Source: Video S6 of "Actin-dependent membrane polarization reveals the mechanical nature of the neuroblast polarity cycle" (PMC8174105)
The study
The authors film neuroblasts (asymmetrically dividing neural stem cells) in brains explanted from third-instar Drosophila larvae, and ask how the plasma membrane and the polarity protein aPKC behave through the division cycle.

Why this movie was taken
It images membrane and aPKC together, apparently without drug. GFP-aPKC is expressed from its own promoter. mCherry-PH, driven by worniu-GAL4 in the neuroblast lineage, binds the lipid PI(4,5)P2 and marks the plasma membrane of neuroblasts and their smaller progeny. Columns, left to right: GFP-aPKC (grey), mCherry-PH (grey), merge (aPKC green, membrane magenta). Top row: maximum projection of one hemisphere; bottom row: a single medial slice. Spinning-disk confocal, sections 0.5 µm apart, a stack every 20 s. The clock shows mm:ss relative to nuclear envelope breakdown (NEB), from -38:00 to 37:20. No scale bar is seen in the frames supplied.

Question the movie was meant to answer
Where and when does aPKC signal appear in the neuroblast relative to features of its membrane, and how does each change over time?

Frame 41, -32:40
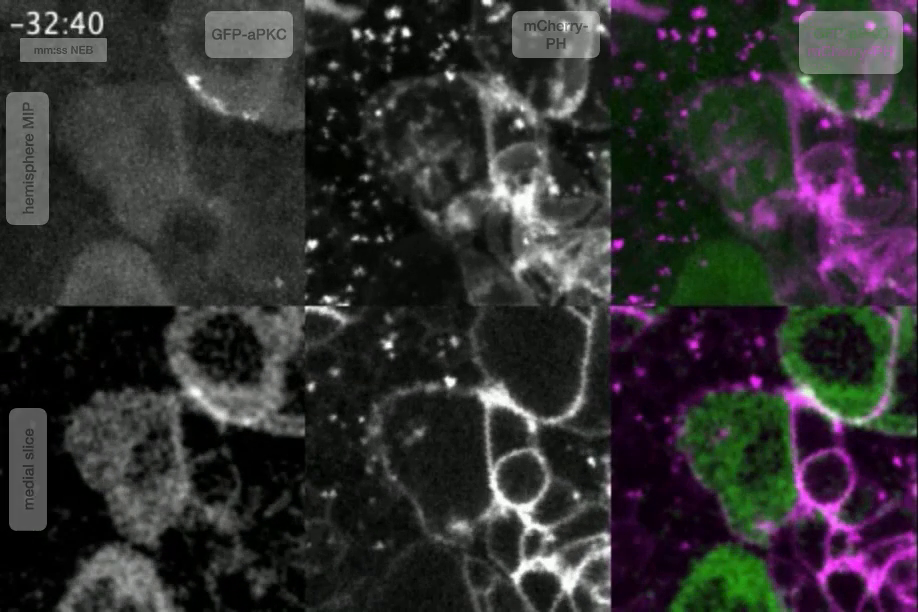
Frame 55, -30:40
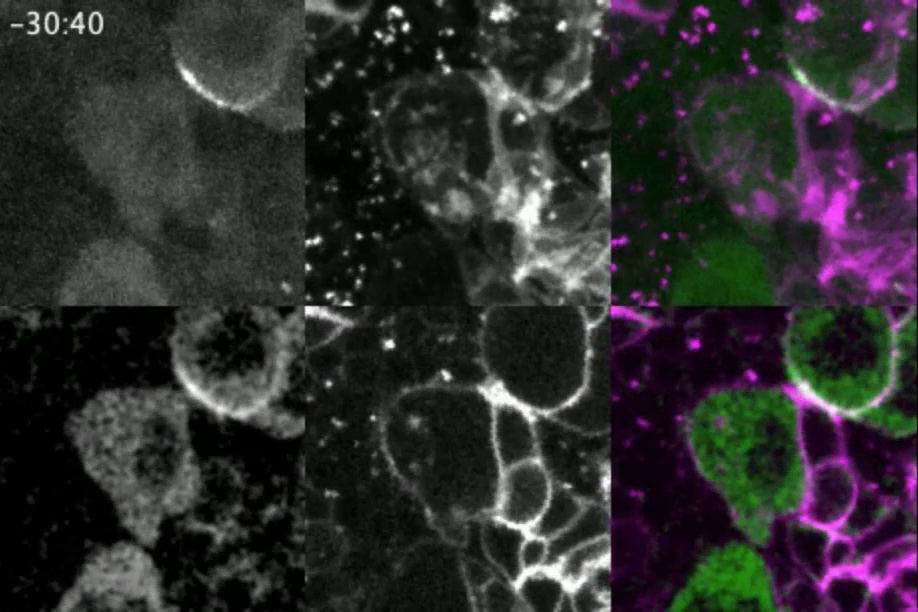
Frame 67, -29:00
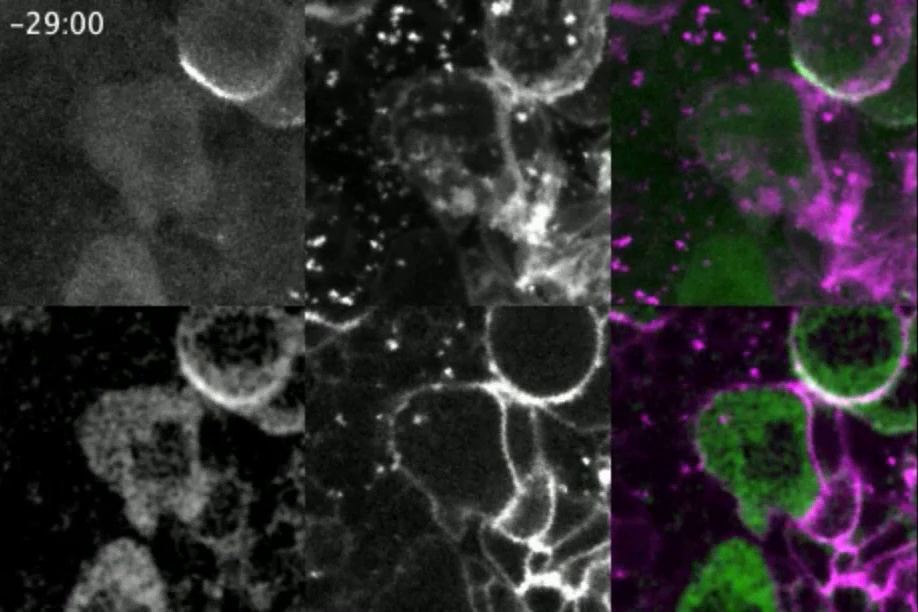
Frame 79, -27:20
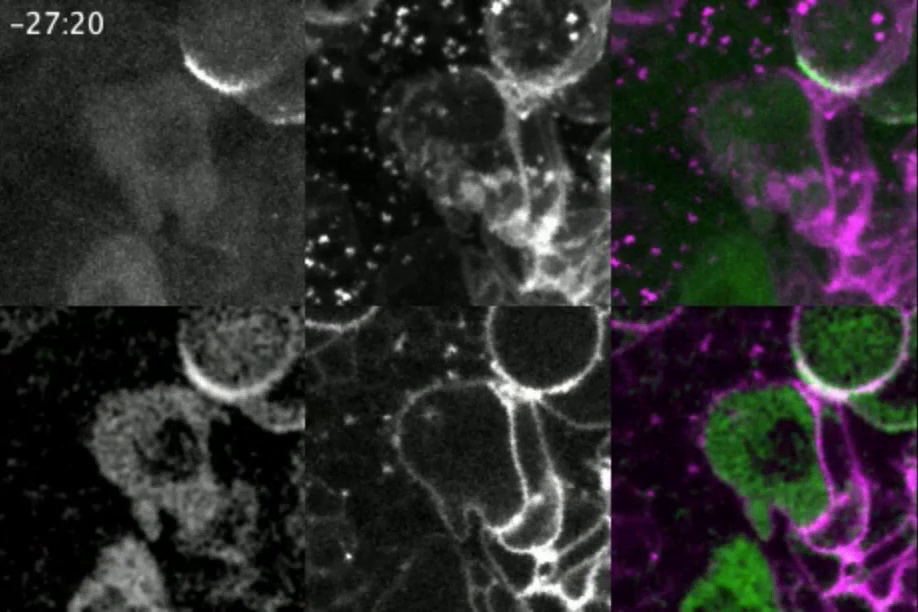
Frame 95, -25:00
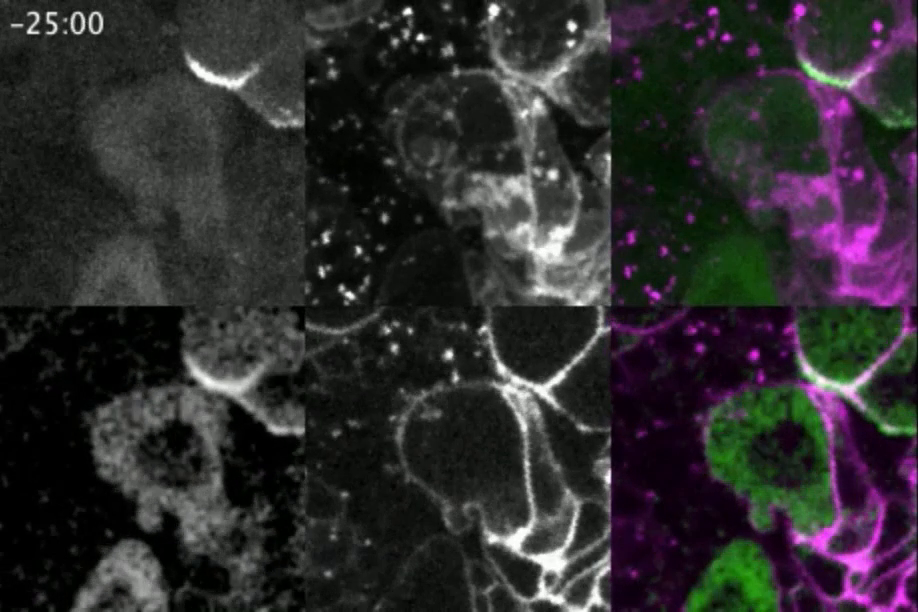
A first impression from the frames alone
An internal PH compartment sits on the future apical side long before aPKC arrives, and may return there after mitosis. Frames: an internal PH cluster recurs from about -34:00 in the cytoplasm away from the visible progeny, fading and reappearing. The nucleus lies on the other side and the aPKC arc later forms on the cluster's side. Faint internal PH spots seem to return in the upper cytoplasm at 35:20-37:20. Established: interphase neuroblasts keep an active apical centrosome that preserves their axis between divisions. Inference: the cluster could be a pericentrosomal endosome or folded membrane that marks the axis while the cortex is unpolarized. The notes treat it only as something that fails to recruit aPKC.

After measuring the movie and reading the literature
Membrane spots gather inside one fly stem cell
In one filmed fly neural stem cell, a cluster of membrane-marker spots sits inside the cell opposite the nucleus before division and ends up on the side where the polarity protein aPKC then gathers, but three cells carrying a different colour of the same marker did not clearly show it.

Limits first. This is one cell and one filmed aPKC cap. Of four cells with a medial slice, one shows the cluster clearly; three GFP-PH cells do not, one of them starting too near mitosis to be a fair test. Nothing in these files identifies the centrosome, microtubules or any organelle.

Within that cell the first reader saw a real thing. PH-positive spots cluster inside the neuroblast, away from its outline, in nearly every distinct time point from -33 to -13 minutes. They are brighter than dark fluctuations of the same size and have no counterpart in the aPKC channel.

Their position is less simple than claimed. The cluster lies 150-166 degrees from the nucleus and the two turn together, the cluster from 154 to 84 degrees and the nucleus from 357 to 278. The cap appears near 98 and settles near 83. In the first six minutes only 17% of spot area lies within 60 degrees of the later cap, below the 39% expected from cytoplasm; afterwards it is 77-91% against about 40%. So the cluster arrives on the apical side; it does not mark that axis throughout.

Around nuclear envelope breakdown the spots scatter to both sides. They persist into metaphase without apical bias, so the compartment disperses and does not vanish. From 31 minutes spots collect again opposite the reforming nucleus, but enrichment on the former cap side appears only in the last four minutes, and dark fluctuations are then nearly as large. The return is suggestive, and the next cap was not filmed.

The best reading is an endomembrane cluster in the cytoplasm the nucleus leaves free, possibly held at the interphase centrosome. That is inference. Its absence with GFP-PH could mean that acid-resistant mCherry is accumulating in degradative compartments, or that the chosen slices missed it. Geometry alone may explain the side.

The paper mentions only occasional vesicle-like PH signals, and none of Figures 1-4 shows the cluster. The nearest work, Loyer and Januschke, describes internal PH tubules growing from the daughter interface on the other side. What is left as new is the opposite-side cluster in one cell. Their PH::RFP movies with a centrosome marker could show whether it sits at the apical centrosome. An interphase aster that helps orient division is established, so organelles gathering there would be ordinary.

A decisive test: GFP- and mCherry-PH in the same cells with centrosome and lysosome markers, in 3D over two cycles. The file is Video S5, not S6.

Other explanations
These overlap, so the figures do not sum to one.
1. Geometry alone: an eccentric nucleus leaves cytoplasm on one side. For: constant opposition to the nucleus, which turns with it. Against: blobs are tighter (R 0.70-0.98 before -8 min) than cytoplasm (R 0.20-0.29), but one cohesive cluster would give that anyway, so this is weak. About 45% as the full reason for the side.
2. Acid-resistant mCherry in degradative compartments, not a PI(4,5)P2 compartment. For: not clear in 3 GFP-PH cells; many mCherry puncta outside the lineage. Against: cells, slices and expression differ. About 50%.
3. Infolded membrane or neighbour process. For: only one plane is supplied; the basal side does infold at -32 to -15 min. Against: separate from the outline in most frames, splits into moving puncta. About 15%.
4. Daughter-interface tubules or an internalised midbody (PMC6138640). For: PH-positive, present in interphase, lost at prophase. Against: tubules lie on the daughter side; a midbody would be one punctum. About 8%.
5. Noise or compression. Under 2% for -38 to -13 min; about 15% for the return at 31-38 min, where dark excursions are nearly as large.

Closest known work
PMC6138640 (Loyer and Januschke 2018; opened, passages), the nearest: larval neuroblasts with PH::RFP plus a centrosome marker; PH::GFP tubules extend into the cytoplasm from the neuroblast/last-daughter interface through interphase and vanish at prophase; midbody internalised in 17/51 cycles; the apical centrosome is occasionally detached (4/68 controls). Same: internal PI(4,5)P2-marker structures with interphase timing. Left as new: a cluster on the opposite side, in one cell.
PMC8174105 (source; opened): occasional vesicle-like signals only.
Januschke and Gonzalez 2010 (reference in PMC6138640; not opened): interphase microtubule aster as determinant of division orientation.
PMC1971134 (abstract only): one centrosome anchored near a cortical region in interphase neuroblasts.
PMC5467175 and PMC8836802 (abstracts only): Sara endosomes in fly sensory precursors and lysosomes in human neural stem cells partition unequally; other cells, not an interphase cluster.

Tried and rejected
Bleed-through (GFP ratio at most 1.00 in the interphase windows). Noise as the source of the early cluster. aPKC angle before -13 min (progeny-side signal). S3 blob flags (at least partly mask leaks). A comparison of peak contrast to cortex, 1.42 main vs 0.29 in S3, not used because the main value may include progeny edge. A brief apical membrane bleb at about 18-22 min, a different structure. Reading the two upper groups at NEB as spindle poles: not claimed, no spindle marker and a third low spot.

